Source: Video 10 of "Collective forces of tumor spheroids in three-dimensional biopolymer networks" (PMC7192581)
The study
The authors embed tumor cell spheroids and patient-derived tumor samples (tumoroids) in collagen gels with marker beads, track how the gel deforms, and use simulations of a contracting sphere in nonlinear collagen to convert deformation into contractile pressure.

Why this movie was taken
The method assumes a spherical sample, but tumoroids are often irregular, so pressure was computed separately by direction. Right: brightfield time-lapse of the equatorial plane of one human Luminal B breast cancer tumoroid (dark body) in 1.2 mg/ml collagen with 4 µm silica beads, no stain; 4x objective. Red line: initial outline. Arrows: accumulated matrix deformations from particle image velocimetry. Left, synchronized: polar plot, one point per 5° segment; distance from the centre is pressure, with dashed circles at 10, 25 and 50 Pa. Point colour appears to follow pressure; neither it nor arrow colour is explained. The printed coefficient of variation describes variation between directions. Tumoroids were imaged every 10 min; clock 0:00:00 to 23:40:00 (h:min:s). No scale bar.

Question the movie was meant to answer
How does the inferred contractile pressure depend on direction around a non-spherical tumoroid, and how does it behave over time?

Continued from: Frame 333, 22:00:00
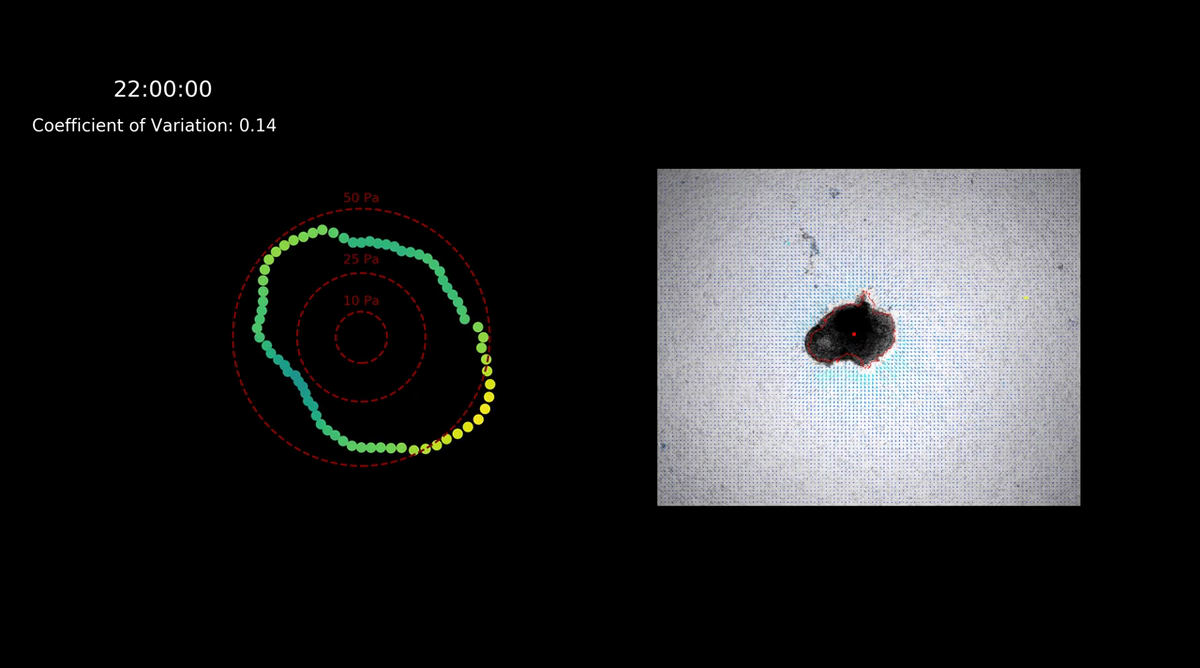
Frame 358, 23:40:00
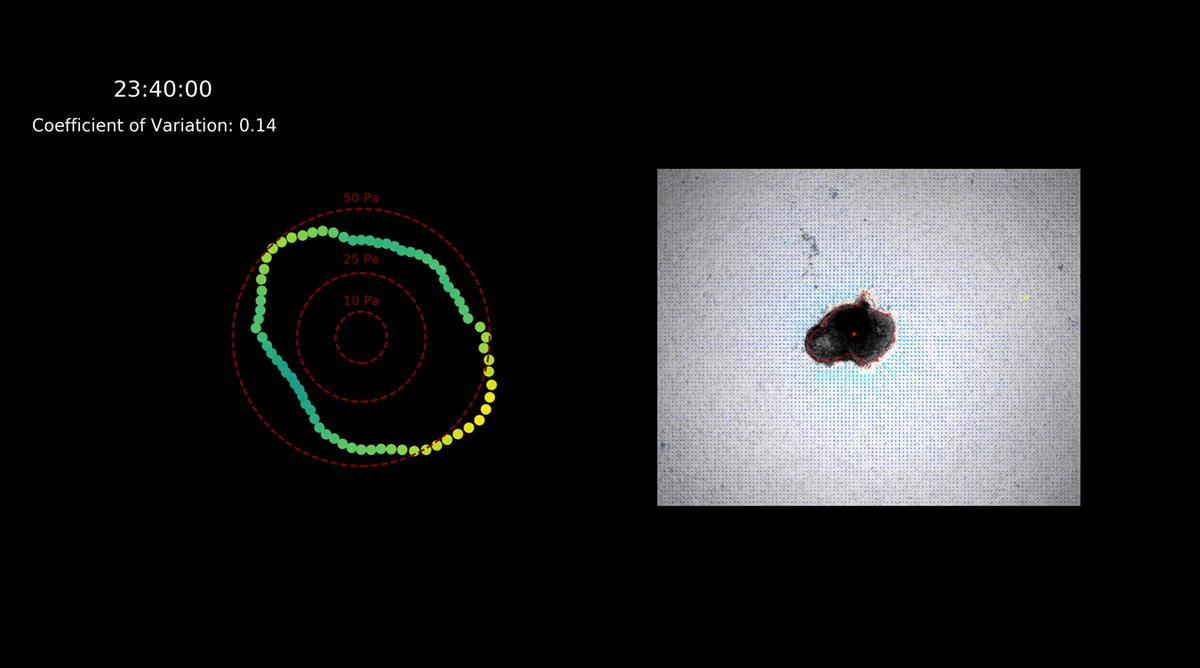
The tumoroid ends still holding its load and gaining slightly: the lobe-side minimum rises from about 29–30 to 31 Pa, and the upper peak recovers from about 47 to 49 Pa, mostly after 23:00. The lower side opposite the lobe stays near 55–56 Pa and the bud dip near 37–38. Gains this small at separate places probably reflect cells adjusting actomyosin tension or fibre grip, although load sharing through the collagen or drift could contribute.

Strongest now exceeds weakest by about 1.8-fold, down from about twofold at 19:00. Printed variation flips to 0.17 at 22:10 and back to 0.14 with almost no profile change, which coarse rounding explains; the plotted spread stays near 0.15. The slower rise after 16:00 and the easing after 19:00 are visible in the points themselves and so stand.

Over the day the tumoroid pulled in every direction, rising quickly and then slowing to a near plateau, with a lasting oblique bias. It did not compact: after a slight early retraction its projected area grew by about a fifth, filling the hollow underside and extending the lobe side. The movie cannot separate uneven contractility from this irregular and changing shape.

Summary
The tumoroid's cells probably pull on collagen through integrins using actomyosin tension, and the network carries that pull far into the gel. Beads report matrix movement; pressure is inferred from it through a contracting-sphere model.

At 0:00 the matrix is barely loaded, at about 5–8 Pa. By 0:50 pressure reaches 14–21 Pa, and by 6:20 roughly 25–42 Pa, too quickly to need growth. The rise then slows, with pauses and renewed local gains. The upper peak, between the bud and side lobe, nears 50 Pa by 12:00 and then wavers. The lower side opposite the lobe keeps climbing, passing 50 Pa by 16:00 and reaching 54–55 Pa by 19:00. The lobe side stays near 26–29 Pa for most of the second half, then recovers to about 31 Pa by 23:40.

The body does not compact. Its edge opposite the lobe retracts slightly at first, but its projected area is back at the starting value within about 4 hours, 5% above it by 8:00 and about 20% above it by 19:00, then nearly steady. Tissue moves outward mainly along the lobe and into the hollow underside, so the outline becomes rounder, and the lobe's centre pales. Cells thus reel in the gel while the body spreads.

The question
The movie answers partly. It clearly shows that inferred pressure depends on direction: every sector pulls, but from about 3:00 onward an oblique axis dominates over a weak lobe side. Strongest exceeds weakest about 1.7-fold at 6:20, twofold at 19:00 and 1.8-fold at 23:40. Pressure rises fast, averages about 40 Pa by 12:00 and gains only 2–3 Pa more. The spread between directions holds near 0.13–0.15 until 15:00, climbs to 0.18 by 19:00 and eases to 0.15. That is modest, but about twice the 0.06–0.08 printed for the rounder Luminal B spheroid in the study's companion movie once it is loaded. Sudden flips in the printed value match coarse rounding and should not be read as biology.

The movie cannot say whether uneven contractility or irregular, changing shape causes the pattern. It shows one tumoroid in one plane, and the spherical model itself could bias sectors.

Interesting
First, the body expands while its matrix is drawn inward. Surface cells may spread outward along the fibres they pull, or falling surface tension may let the body relax; glioblastoma spheroids can expand while collagen moves toward them (PMC11069407). High confidence in the expansion, low in its cause, since brightfield cannot separate spreading, flattening and growth. Labelled nuclei and membranes tracked in three dimensions could tell these apart.

Second, the leading direction changes at about 13:00, from the upper peak to the side opposite the lobe, and the sharp step beside the bud, about 16 Pa at 8:00, shrinks to about 6 Pa by 23:40. Regional actomyosin activity or fibre grip may shift, but because the shape also changes, geometry is not excluded. Moderate confidence in the shift. Live myosin imaging with local inhibition could test it.

Third, the lobe side has the weakest inferred pull yet extends outward clearly. Outward tissue movement could cancel inward displacement there, or its cells could pull less. Low confidence, because the underside also spreads without being weak. Shape-matched simulations with uniform contractility, using the evolving outline, could separate geometry from cell behaviour.

